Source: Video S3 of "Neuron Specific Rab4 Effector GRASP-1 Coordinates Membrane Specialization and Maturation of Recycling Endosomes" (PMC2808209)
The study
The authors ask what GRASP-1, a protein first found as a partner of the glutamate receptor-interacting protein GRIP, does in the endosomal system of neurons, using cultured rat hippocampal neurons (from embryonic day 18), other cell lines, biochemistry and brain slices.

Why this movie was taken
It is part of the description of where GRASP-1 sits relative to markers of different endosomes. A living neuron expresses two introduced fusion proteins: GFP-Rab11 (left panel), a small GTPase used as a marker of recycling endosomes, and mRFP-GRASP-1 (right panel). Both panels are greyscale and show the two channels of one near-simultaneous recording, exposed alternately by TIRF microscopy (100x objective) at 37°C. No drug or stimulation is mentioned. The printed clock (min:s) runs from 00:00.000 to 03:21.961. The caption says 1 frame per second, but the file has 129 frames, about 1.6 s apart if evenly spaced. Playback is 30x sped up. No scale bar.

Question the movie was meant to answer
How do the Rab11-labelled and GRASP-1-labelled structures look and behave over about 3 min, and how do their positions compare?

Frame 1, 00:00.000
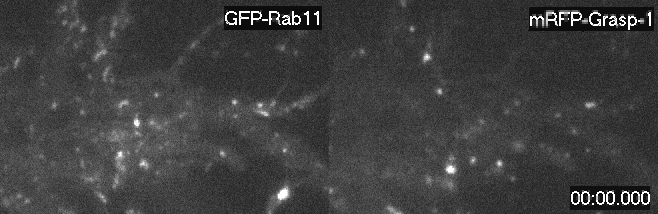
Recycling endosomes in this hippocampal neuron take internalised membrane and receptors and send them back to the surface. Rab11 acts as their switch: in its GTP-bound form it sits on the membrane and recruits effectors, including motor adaptors and tethers, and otherwise it can be extracted into the cytosol. In neurons this route is known to return cargo such as transferrin and AMPA receptors. GRASP-1 links to receptor handling through GRIP, so the question is whether it occupies Rab11 membranes, a neighbouring endosome class, or both. TIRF shows only organelles close to the adherent membrane, so deeper endosomes are missed.

At the start, GFP-Rab11 marks many compact puncta plus short curved or elongated structures, probably tubular or clustered endosomes, across a broad part of the cell (probably soma or a thick dendrite) and along thin processes. The haze between them may be cytosolic Rab11 or out-of-focus membrane. mRFP-GRASP-1 labels fewer, mostly round puncta. Some positions roughly correspond, as in the process on the far side of the broad region, but the bright Rab11 punctum enlarged here has no equally bright GRASP-1 partner. Overlap therefore looks partial, though expression level and alternating exposure could affect it. Shared movement, which one frame cannot show, would be stronger evidence of a common organelle.

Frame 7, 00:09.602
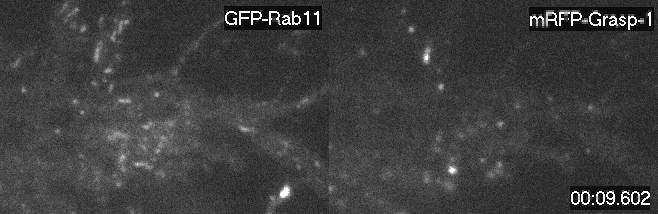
The recycling endosomes are being remodelled within seconds, while several GRASP-1 structures stay nearly in place. In the broad region, one curved Rab11 endosome straightens into a short rod by about 6 s, and a compact cluster below it becomes elongated. Tubule extension or rotation along microtubules could explain this, but the cytoskeleton is unlabelled. The bright Rab11 punctum dims sharply within 1.6 s, stays in place until about 8 s, then is lost there. It may have left the TIRF layer, moved away or fused; dimming alone cannot identify exocytosis.

Shared behaviour now strengthens the case for some common carriers. In the far process, closely matched Rab11 and GRASP-1 puncta persist for about 8 s, then both fade. Above the broad region, a bright GRASP-1 punctum lengthens at the position of an elongated Rab11 structure, suggesting one organelle or two closely stacked. Many Rab11 endosomes still lack a bright GRASP-1 partner, so overlap remains partial.

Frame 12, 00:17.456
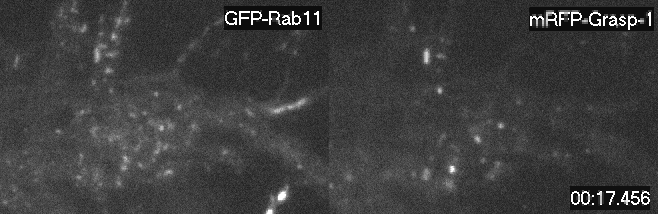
Rab11 membrane is building up into a long carrier at the base of the thin process leaving the broad region. A short Rab11 rod lies near the branch point at about 11 s, further segments line up beside it by 14 s, and by 16 to 17 s they read as one nearly continuous tubule along the process. Fusion or a tubule being pulled out along microtubules would fit, as would several carriers queuing or membrane entering the TIRF layer. GRASP-1 is not enriched along it, so Rab11 membrane can gather without a bright GRASP-1 signal.

Above the broad region the pairing holds: the GRASP-1 structure and its elongated Rab11 partner are both now upright rods lying at the same place, and smaller neighbouring puncta also match. This favours GRASP-1 residing on a stable subset of Rab11 endosomes. In the broad region, Rab11 rods give way to mostly small puncta, while the brightest GRASP-1 punctum barely moves.

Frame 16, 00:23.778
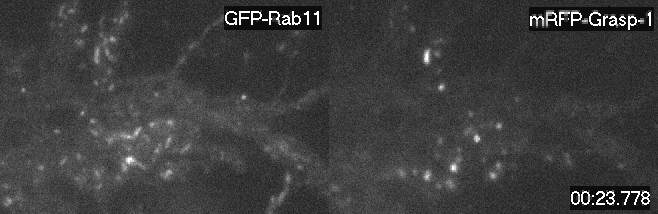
The long Rab11 carrier proves transient. By 19 s its bright membrane is split between a distal segment in the process and a curved piece nearer the broad region. The inner piece is gone at 20.6 s and the outer one fades by about 22 s, leaving the process faintly outlined. Fission with the pieces moving apart would fit, as would departure from the TIRF layer. In the neighbouring thin process, very bright Rab11 bodies give way within 1.6 s to a slender thread, perhaps a tubule drawn out of them or a different carrier arriving.

In the broad region, Rab11 puncta are replaced by a longer, branched-looking tubule and a bright node, through fusion, tubulation or simple alignment of carriers. GRASP-1 structures largely hold their positions, some matching Rab11 clusters at the region's lower edge, while the brightest sits beside the new node rather than on it. GRASP-1 thus seems to mark more persistent sites, probably endosomal subdomains, that the mobile Rab11 tubules share only in part.

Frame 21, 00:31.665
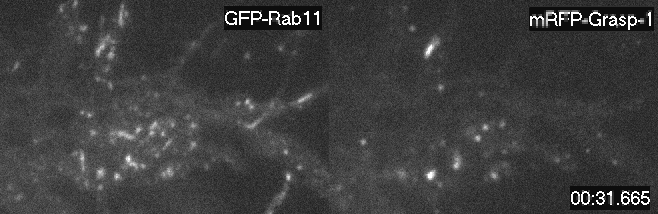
Two modes of Rab11 traffic now run side by side: fast tubular carriers in the processes and slower endosomes that share GRASP-1. A straight Rab11 rod appears within 1.6 s in the thin process at 28.5 s and persists. By 31.7 s a bent tubule also lies at the process base, while a resident punctum nearby has gained neighbours. Inward transport or separate carriers surfacing in the TIRF layer could explain this order. Neither tubule has a bright GRASP-1 counterpart. In the neighbouring process, the Rab11 thread and the punctum at its end hold their place.

Above the broad region, GRASP-1 and Rab11 rods lying at the same place tilt together by about 30 degrees between 25 and 30 s. This joint reorientation is strong evidence for one organelle, or two tightly coupled ones. In the broad region, the GRASP-1 body beside the Rab11 node dims and shifts toward it, leaving as brightest a punctum that sits on a Rab11 punctum at the lower edge. A new Rab11 rod nearby lacks a bright partner. Sharing is therefore selective, not simply confined to immobile endosomes.

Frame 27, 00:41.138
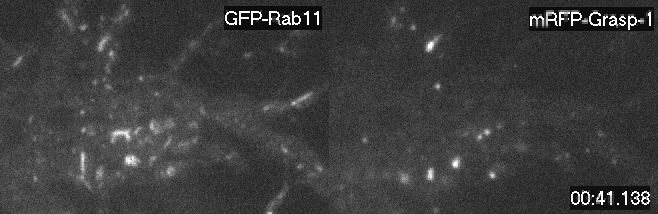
A Rab11 endosome that shares its site with GRASP-1 condenses during this interval. At the lower side of the broad region, its bright node carries a short tail until about 36 s. By 38 s it is a compact body with a small punctum just beyond it, and by 41 s it is rounder. Tail retraction with a vesicle pinching off would fit, as would rotation out of the TIRF layer. The closely apposed GRASP-1 structure, initially elongated, becomes compact and brighter by 35 to 36 s, before the Rab11 body does.

The neighbouring Rab11 tubule bends from a wavy line into an arch within about 5 s and persists without bright GRASP-1, so even lasting Rab11 tubules can lack it. Another rod at the region's edge straightens, probably along an unlabelled filament.

Above the region, both partners shorten by 41 s, again changing together. The bent tubule at the process base is gone by 33 s, while the rod farther out stays, so not every carrier there is fast-moving.

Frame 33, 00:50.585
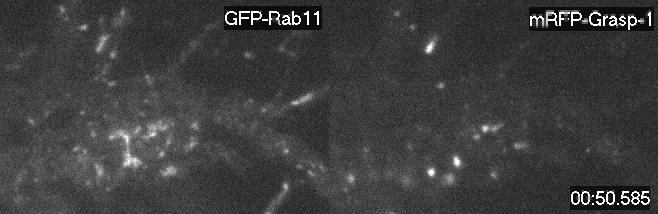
Two recycling-endosome compartments seem to become linked, one carrying GRASP-1 and one largely lacking it. The compact Rab11 body first loosens into lobes at about 43 s. One arm of the arched tubule then grows toward it, making contact by 46 s, and the connection thickens by 47 to 49 s and still holds at 50.6 s. Motor-driven tubule extension followed by tethering or fusion would fit, but TIRF cannot show whether the membranes are continuous or only touching. GRASP-1 stays compact on the Rab11 body and does not visibly spread along the bridge, so it probably occupies a restricted subdomain, though weak signal could be missed.

Next to this junction, Rab11 endosomes line up into a band while the GRASP-1 puncta at the matching site draw together into a short row, another joint rearrangement. A newly visible GRASP-1 structure farther along also matches a Rab11 one. The pair above the region holds steady, while the straight Rab11 rod at the region's edge, long-lasting until 49 s, is lost by 50.6 s.

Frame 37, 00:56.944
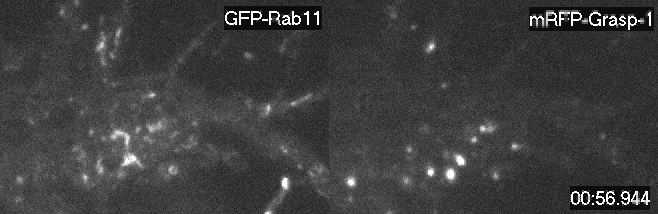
GRASP-1 now becomes prominent at a site without a comparably bright Rab11 endosome, so incomplete sharing runs both ways. Beside the Rab11 junction, a blurred GRASP-1 spot becomes compact and very bright over about 5 s. Its gradual sharpening in place suggests an organelle approaching the adherent membrane, though protein recruitment or clustering could contribute. Matching persists elsewhere: GRASP-1 still sits on the Rab11 node, and at the region's far edge a GRASP-1 punctum brightens where a Rab11 punctum becomes visible.

The Rab11 bridge persists for at least 10 s, favouring a real connection or stable tethering over a chance crossing. Its arch opens into a hook and its node broadens into a triangle, while GRASP-1 there remains compact. Above the region, Rab11 spreads into neighbouring strands by 56.9 s, but GRASP-1 stays at one spot and dims.

In the processes, a Rab11 punctum appears inward of the straight rod by 53.7 s, and another at the thread's tip brightens abruptly at 56.9 s, probably through local accumulation or entry into the TIRF layer.

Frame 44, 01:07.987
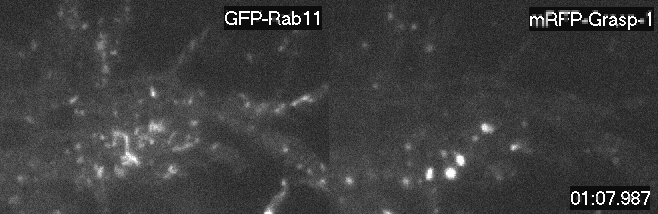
Rab11 membrane travels along the neighbouring process. The bright body at the thread's tip lies well down the process by 58.5 s, pauses there until about 60 s, then is lost, leaving a thinner thread. Fast displacement, a pause and departure suit motor-driven transport, though a separate endosome entering the TIRF layer could mimic the first step. In the other process, the long-lived rod loses its inner punctum, thickens, then kinks by 66 to 68 s as smaller endosomes collect inward of it, perhaps by tethering or fusion.

The bridged Rab11 endosome sends a leg toward the brightest GRASP-1 site: its node becomes a tripod by 58.5 s, and one leg ends at that site until about 1:05, then thins away and leaves a modest Rab11 punctum there. A tubule reaching out to tether or deliver membrane would fit. The bridge itself still holds, with compact GRASP-1 at its node.

Elsewhere, the GRASP-1 structure above the region fades by about 65 s while its Rab11 partners become dimmer and beaded. The short GRASP-1 row draws into one body as the matching Rab11 cluster tightens.

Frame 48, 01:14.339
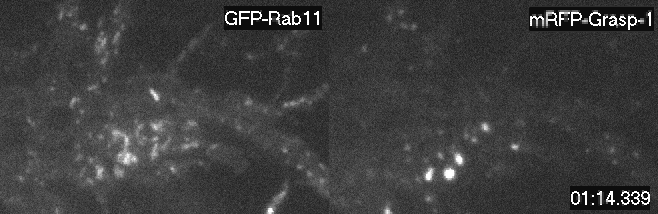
Recycling endosomes switch quickly between compact and tubular forms here, while GRASP-1 stays at a few lasting sites. At the upper edge of the broad region, a short Rab11 body becomes an oblique rod within 1.6 s, then holds its place for about 5 s without bright GRASP-1. Tubule extension followed by tethering would fit, as would a tilted tubule rotating into the TIRF layer.

The compact Rab11 cluster loosens after about 70 s, and a short tubule appears beneath it by 72.8 s, perhaps drawn from it. GRASP-1 at the matching site shrinks and dims, another joint change. Nearby, a Rab11 tubule breaks into puncta, then a shorter rod is seen there, while its GRASP-1 punctum remains. This supports GRASP-1 marking a lasting subdomain from which tubules come and go.

The Rab11 bridge holds, with compact GRASP-1 at its broadened node. A modest Rab11 punctum persists at the brightest GRASP-1 site, so the two proteins probably share that endosome in unequal amounts.

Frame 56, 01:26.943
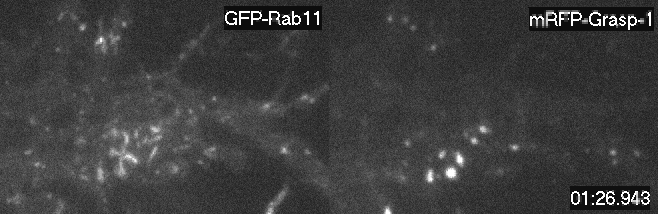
The joined Rab11 endosome opens into a branched tubular network that again reaches the brightest GRASP-1 site. Its node loosens into a loop at about 1:16, a curved strand extends toward the modest Rab11 body at that site by 1:19 to 1:21, and by 1:27 arms radiate from a common junction, with the earlier bridge as one of them. Tubule growth and tethering or fusion would fit, though neighbouring membranes could merely touch. GRASP-1 stays punctate: the bright lower spot and the old node spot persist, and a weaker one strengthens at the end of another arm. GRASP-1 thus probably occupies local domains on shared membrane.

Elsewhere the two proteins also coincide, at a punctum in the thick process that brightens in both channels within about 3 s and at a cluster tightening above the region. In contrast, two Rab11 carriers without bright GRASP-1 are lost: the process rod gives way to separate puncta by 1:24 to 1:27, perhaps by fission, and the oblique rod vanishes within 1.6 s after holding its place for about 16 s.

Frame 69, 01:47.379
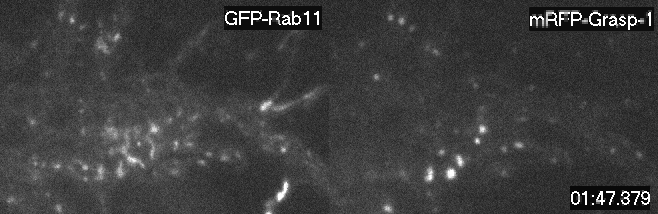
Rab11 membrane gathers again at the process base, where the branch point seems to be a recurrent stopping place. A short rod there is lost by 1:33, a punctum is back by 1:38, and a tubule then lies farther out at 1:41. By 1:44 a new short rod brightens at the branch, and by 1:47 it is a bright body beside a curved tubule. Inward delivery followed by tethering or fusion would fit, but so would carriers entering the TIRF layer. This body has no bright GRASP-1. In the neighbouring process, a punctum becomes a bright, elongated body within the last few seconds, but the printed clock covers the matching part of the GRASP-1 panel, so its partner cannot be judged.

In the broad region, the radiating Rab11 network lasts through the whole interval. Its junction rounds up by 1:33 while its main arms stay in place, and by 1:47 the rounded body has drawn out into a tapering tubule. The GRASP-1 puncta hold their places on it throughout, supporting lasting domains on a connected, slowly changing membrane. Pairing can still loosen: in the thick process, GRASP-1 fades while its Rab11 punctum remains, perhaps through GRASP-1 dissociation or separation of two endosomes.

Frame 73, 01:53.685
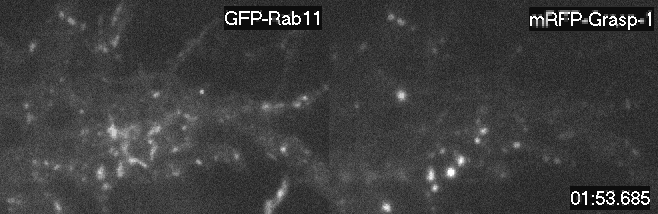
Two new arrivals here show the two extremes of sharing. In the upper broad region, a GRASP-1 structure is faint and diffuse at about 1:50 and becomes bright and compact by 1:53.7, with no comparable Rab11 signal at its position. It probably approached the adherent membrane, though recruitment could contribute. It may be another endosome class, or one with too little GFP-Rab11 to detect. At the lower edge, a small punctum carrying both proteins appears just beyond an existing shared body by 1:53.7. Budding of a mixed carrier would fit, as would a nearby endosome entering the TIRF layer.

GRASP-1 can also be on fast carriers. At the base of the thick process a bright GRASP-1 rod appears at 1:52.1 and is a dim streak farther inward at 1:53.7, with a short Rab11 rod lying between the two positions. Because the channels are exposed in turn, this could be one mixed carrier moving inward.

The Rab11 accumulation at the thin process base is short-lived: its bright body shrinks within 1.6 s and is lost by 1:50.5, then puncta are seen at the branch and beyond, one of them with weak GRASP-1. In the broad region, Rab11 rods form a looser network with a bright node lacking GRASP-1, yet the main GRASP-1 puncta keep their Rab11 partners.

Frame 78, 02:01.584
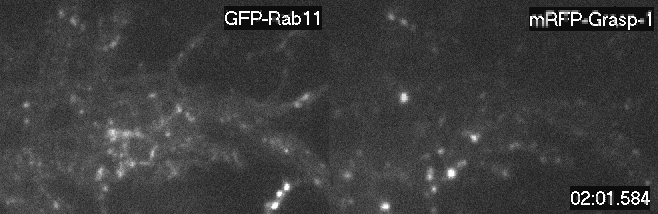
Rab11 membrane delivery in the processes is abrupt, while the broad-region network closes into a new form. In the neighbouring process, the Rab11 body shrinks until 1:58.4, then a much brighter mass appears within 1.6 s and resolves into a row of discrete bodies by 2:01.6. A clustered carrier arriving and separating would fit, as would compact endosomes surfacing in the TIRF layer; the clock hides GRASP-1 there. In the thick process between this and the branch, one Rab11 punctum becomes two, then three, then fades to one weak spot within about 6 s, without bright GRASP-1. The punctum at the branch point is lost by 1:58, while the pair farther out stays and carries a weak GRASP-1 punctum.

In the broad region, Rab11 rods join or align by about 1:57 into a box-like loop that persists. Two GRASP-1 puncta near its upper corner draw into one by 2:00, perhaps by fusion or clustering on connected membrane. The GRASP-1 punctum that had held the old node for well over a minute is lost within about 3 s, and Rab11 there falls with it. Joint loss suggests that one endosome bearing both left or withdrew from the TIRF layer. The newly arrived GRASP-1 structure stays bright, with at most weak Rab11.

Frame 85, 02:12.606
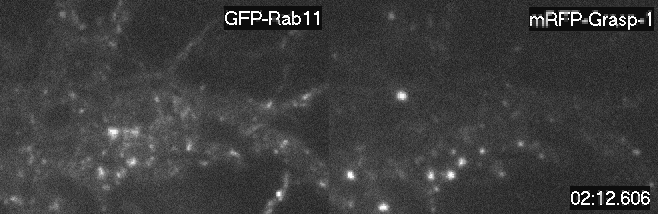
The Rab11 network in the broad region comes apart, and its GRASP-1-bearing parts remain as separate endosomes. The box-like loop holds until about 2:06. By 2:09 its lower part reads as discrete puncta, while the upper edge shortens into a bright node with a small piece beside it, still lacking GRASP-1. Tubule fission or retraction would fit, though so would connecting tubules leaving the TIRF layer. At the lower edge, several compact GRASP-1 puncta now match Rab11 puncta. The one lost from the old node is back in both channels from about 2:08, so the two proteins left and returned together. The merged GRASP-1 punctum near the loop's upper corner fades as the network changes.

The upper GRASP-1 structure gains Rab11: signal there, barely detectable when GRASP-1 first became bright, rises clearly between about 2:03 and 2:08 with little change in GRASP-1. Rab11 recruitment, or docking of a Rab11 carrier, would fit better than the whole endosome approaching the membrane.

In the neighbouring process, the row of Rab11 bodies draws into one by 2:04.7, leaving a thin tail, through clustering or fusion. Near the branch, Rab11 rods come and go within 1.6 to 3 s, suggesting rapid passage, again without bright GRASP-1.

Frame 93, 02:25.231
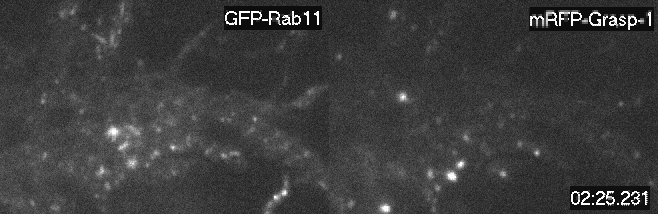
Rab11 carriers keep moving through the processes, while some GRASP-1 sites change in amount or disappear without matching Rab11 changes. In the thick process, the resident Rab11 punctum is lost by 2:17 as a short rod appears farther out. By 2:19 an elongated pair lies farther still, beside a resident endosome that carries modest GRASP-1, and by 2:20 it reads as one punctum. Motor-driven outward transport followed by tethering or fusion fits this order, though separate endosomes could surface in sequence. Near the branch, a Rab11 rod without visible GRASP-1 holds its place from about 2:11 onward, so not every rod there is in transit. The neighbouring process's body becomes two by 2:20, where the clock hides GRASP-1.

At the lower edge, one GRASP-1 punctum dims while its Rab11 partner remains, perhaps through partial GRASP-1 dissociation; the adjacent GRASP-1 body stays bright although its Rab11 falls at the end. Another bright GRASP-1 punctum, with little Rab11, dims and vanishes by 2:19, probably leaving the TIRF layer. A Rab11 rod lasting only about 3 s nearby lacks GRASP-1, whereas the Rab11 node persists.

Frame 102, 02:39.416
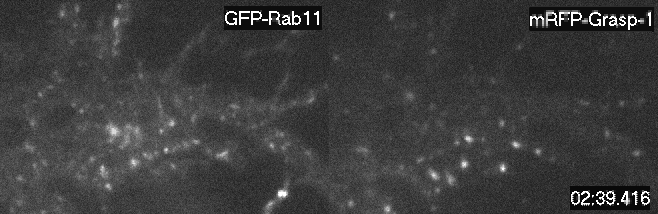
Mixed endosomes appear to leave the adherent membrane, losing both signals together. At the lower edge, Rab11 at the brightest GRASP-1 body falls at about 2:25 and GRASP-1 within the next 1.6 s; GRASP-1 becomes a dim, elongated patch by 2:28, nearly disappears by 2:35, then returns faintly in place without Rab11. An endosome withdrawing from the TIRF layer would fit, though release of both proteins is possible. The upper GRASP-1 structure and its weaker Rab11 also fade in parallel, and by about 2:38 only a weak GRASP-1 signal lies slightly to one side, so it too probably left the layer.

The neighbouring shared body keeps compact GRASP-1 and its Rab11 partner, and a second paired site gains GRASP-1 and elongates. Along the lower edge, Rab11 forms a beaded row by 2:35 to 2:39, perhaps a tubule or carriers on one filament; a GRASP-1 punctum brightens toward its far end, again marking only part of it. In the neighbouring process, two Rab11 bodies merge or stack into one persistent body, where the clock hides GRASP-1.

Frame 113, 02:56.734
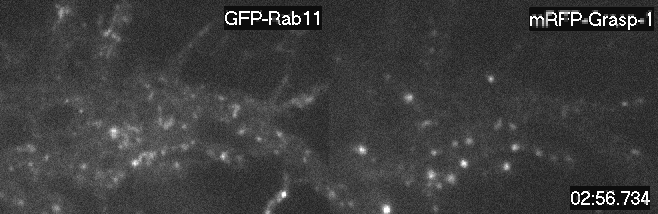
The GRASP-1 sites stay compact while the Rab11 membrane around them changes shape. At the lower edge, the Rab11 endosome sharing a lasting GRASP-1 punctum stretches into a short tubule by 2:50. By 2:57 it forms the bright end of a beaded, arched strand leading toward the row of Rab11 carriers. Tubule growth and tethering or fusion would fit, though the beads may only be aligned. GRASP-1 stays a spot rather than spreading along the strand. Beyond the strand, weaker GRASP-1 puncta extend in a line, some near Rab11 puncta.

At another paired site, the bright Rab11 bodies loosen into a faint patch by 2:46 while GRASP-1 persists. Departure of the whole endosome from the TIRF layer is therefore unlikely; Rab11 membrane probably redistributed, or Rab11 dissociated.

Two upper GRASP-1 structures brighten, one newly visible by 2:50, without matching bright Rab11. Conversely, the Rab11 node and its adjacent loop persist without bright GRASP-1. In the thin process, the thickened Rab11 carrier has a compact GRASP-1 punctum at its inner end, which brightens here after holding nearly the same place since about 1:52. Process membrane can therefore keep a lasting GRASP-1 site too.

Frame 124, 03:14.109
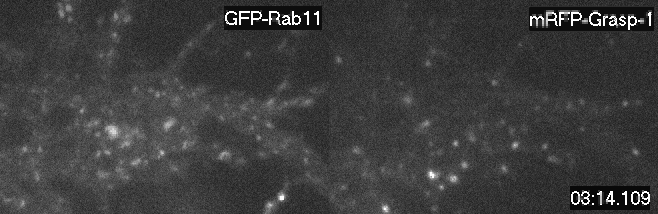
The lower-edge Rab11 strand breaks up, so it was a transient assembly rather than a lasting tubule. It thickens into a band by 3:00, becomes a zigzag of short pieces by 3:03, and is a few separate bodies by 3:14. Fission would fit, but so would several carriers that had lined up and then separated. GRASP-1 at its inner end drops by more than half as the band forms, while Rab11 at that spot also falls; both partly recover by about 3:08. The shared endosome may have shifted or briefly withdrawn, or a second mixed endosome may have arrived.

In the side process, a Rab11 body lies some way out at 3:03 and another is bright at the branch by 3:04.7 to 3:06, then is lost, as inward transport would produce. Nearby in the broad region, a curved Rab11 structure closes into a ring-like shape, reopens, then condenses by 3:06 into a short rod that persists. The Rab11 node broadens, still without bright GRASP-1.

The upper GRASP-1 structures without bright Rab11 prove temporary: one vanishes by 3:00, while another fades by 3:14. In contrast, the adjacent lower-edge GRASP-1 pair persists, although Rab11 there is weak.

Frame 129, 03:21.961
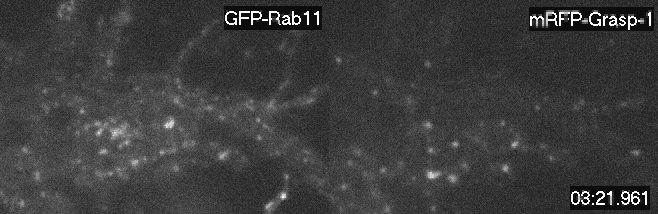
The recycling endosomes keep changing shape to the end, and the long-lived Rab11 node now loosens. It stretches at 3:15.7, then spreads into several dimmer bodies by 3:22, probably through tubulation or fission, although partial departure from the TIRF layer could contribute. The rod beside it condenses and brightens instead. GRASP-1 next to the node changes from an elongated to a compact, brighter punctum by 3:20, at the position of small Rab11 bodies rather than the node's centre.

At the branch point, a Rab11 rod brightens at the mouth of the side process from 3:15.7, lies farther inward at 3:19 and is gone by 3:20. Rapid inward motor transport fits, without bright GRASP-1. In the neighbouring process, the persistent Rab11 body gains a thin extension.

Along the lower edge, Rab11 carriers line up again, while the GRASP-1 pair persists over weak Rab11. Over the whole recording, sharing is partial: roughly four in ten detectable GRASP-1 spots lie at a Rab11 spot, about ten times more than chance, but only about one in five Rab11 spots has GRASP-1. Many fast tubular Rab11 carriers lack bright GRASP-1, though alternating exposure makes moving pairs hard to judge.

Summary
Recycling endosomes return internalised membrane and receptors to the neuron's surface, with Rab11 as their switch. Here Rab11 membrane was remodelled within seconds, while GRASP-1 stayed mostly punctate. Rab11 carriers gathered repeatedly in the processes: a long tubule at a process base (0:14–0:19), a body displaced along the neighbouring process (0:57–1:00), and a rod apparently moving inward (3:16–3:19). In the broad region, an arched tubule reached a compact GRASP-1-bearing endosome by 0:46. This bridge became one arm of a branched network by 1:27, which persisted past 1:47, closed into a box-like loop by about 1:57 and came apart into separate endosomes by 2:09–2:13, several with GRASP-1. Later strands along the lower edge were transient (2:50–3:14). Motor transport, tethering, fusion and fission would fit these changes, but TIRF cannot exclude endosomes entering or leaving the layer near the membrane. Overall activity neither stopped nor clearly changed.

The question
The movie answers this partly. Rab11 marks puncta, rods and branching tubules; GRASP-1 marks fewer, mainly compact puncta. From frame to frame the GRASP-1 pattern changes less, but after about 30 s both patterns have changed equally. Their positions overlap incompletely but well above chance: about 40% of detectable GRASP-1 spots lie at a Rab11 spot (4% expected by chance) and about 20% of Rab11 spots have GRASP-1 (2% by chance). A companion recording with Rab4, in another field, gives about 60% of GRASP-1 spots by the same count (11% by chance). Joint behaviour is the strongest evidence of shared organelles: rods above the region tilt together (0:25–0:30), and both proteins are lost from the old node by 1:58 and return from about 2:08. Bright Rab11 tubules usually lack bright GRASP-1. The clock hides GRASP-1 over most of the neighbouring process, and alternating exposure can separate the two signals of a moving carrier, as may happen at 1:52. The movie cannot establish GRASP-1's function.

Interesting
1. GRASP-1 stays as spots while Rab11 tubules extend from or toward the same sites (0:43–1:05, 1:14–1:27, 2:50–2:57). It may mark a subdomain where tubules form or tether. Moderately sure of the pattern, unsure of the cause. Test with super-resolution or correlative electron microscopy, and count tubules after GRASP-1 knockdown.

2. Sharing changes with time. GRASP-1 fades while Rab11 remains (thick process, about 1:47–1:50), Rab11 disperses while GRASP-1 persists (by 2:46), and a GRASP-1 structure that arrives at 1:53 with little Rab11 gains it by 2:08. This could reflect separate membrane exchange or endosome maturation. Moderate confidence in the changes, low in the cause, because endosomes may meet or separate. Test with simultaneous two-colour 3D imaging, FRAP, Rab11 mutants and Rab4 as a third marker.

3. Rab11 carriers repeatedly gather at the process base and branch point (0:14, 1:47, 2:11–2:25, 3:05, 3:17), mostly without bright GRASP-1, although a compact GRASP-1 punctum holds farther out in the thin process from about 1:52. This may be a sorting or pausing site. Moderately sure of recurrence, less of function. Test with microtubule labelling, motor inhibition and tracking of transferrin or AMPA-receptor cargo.

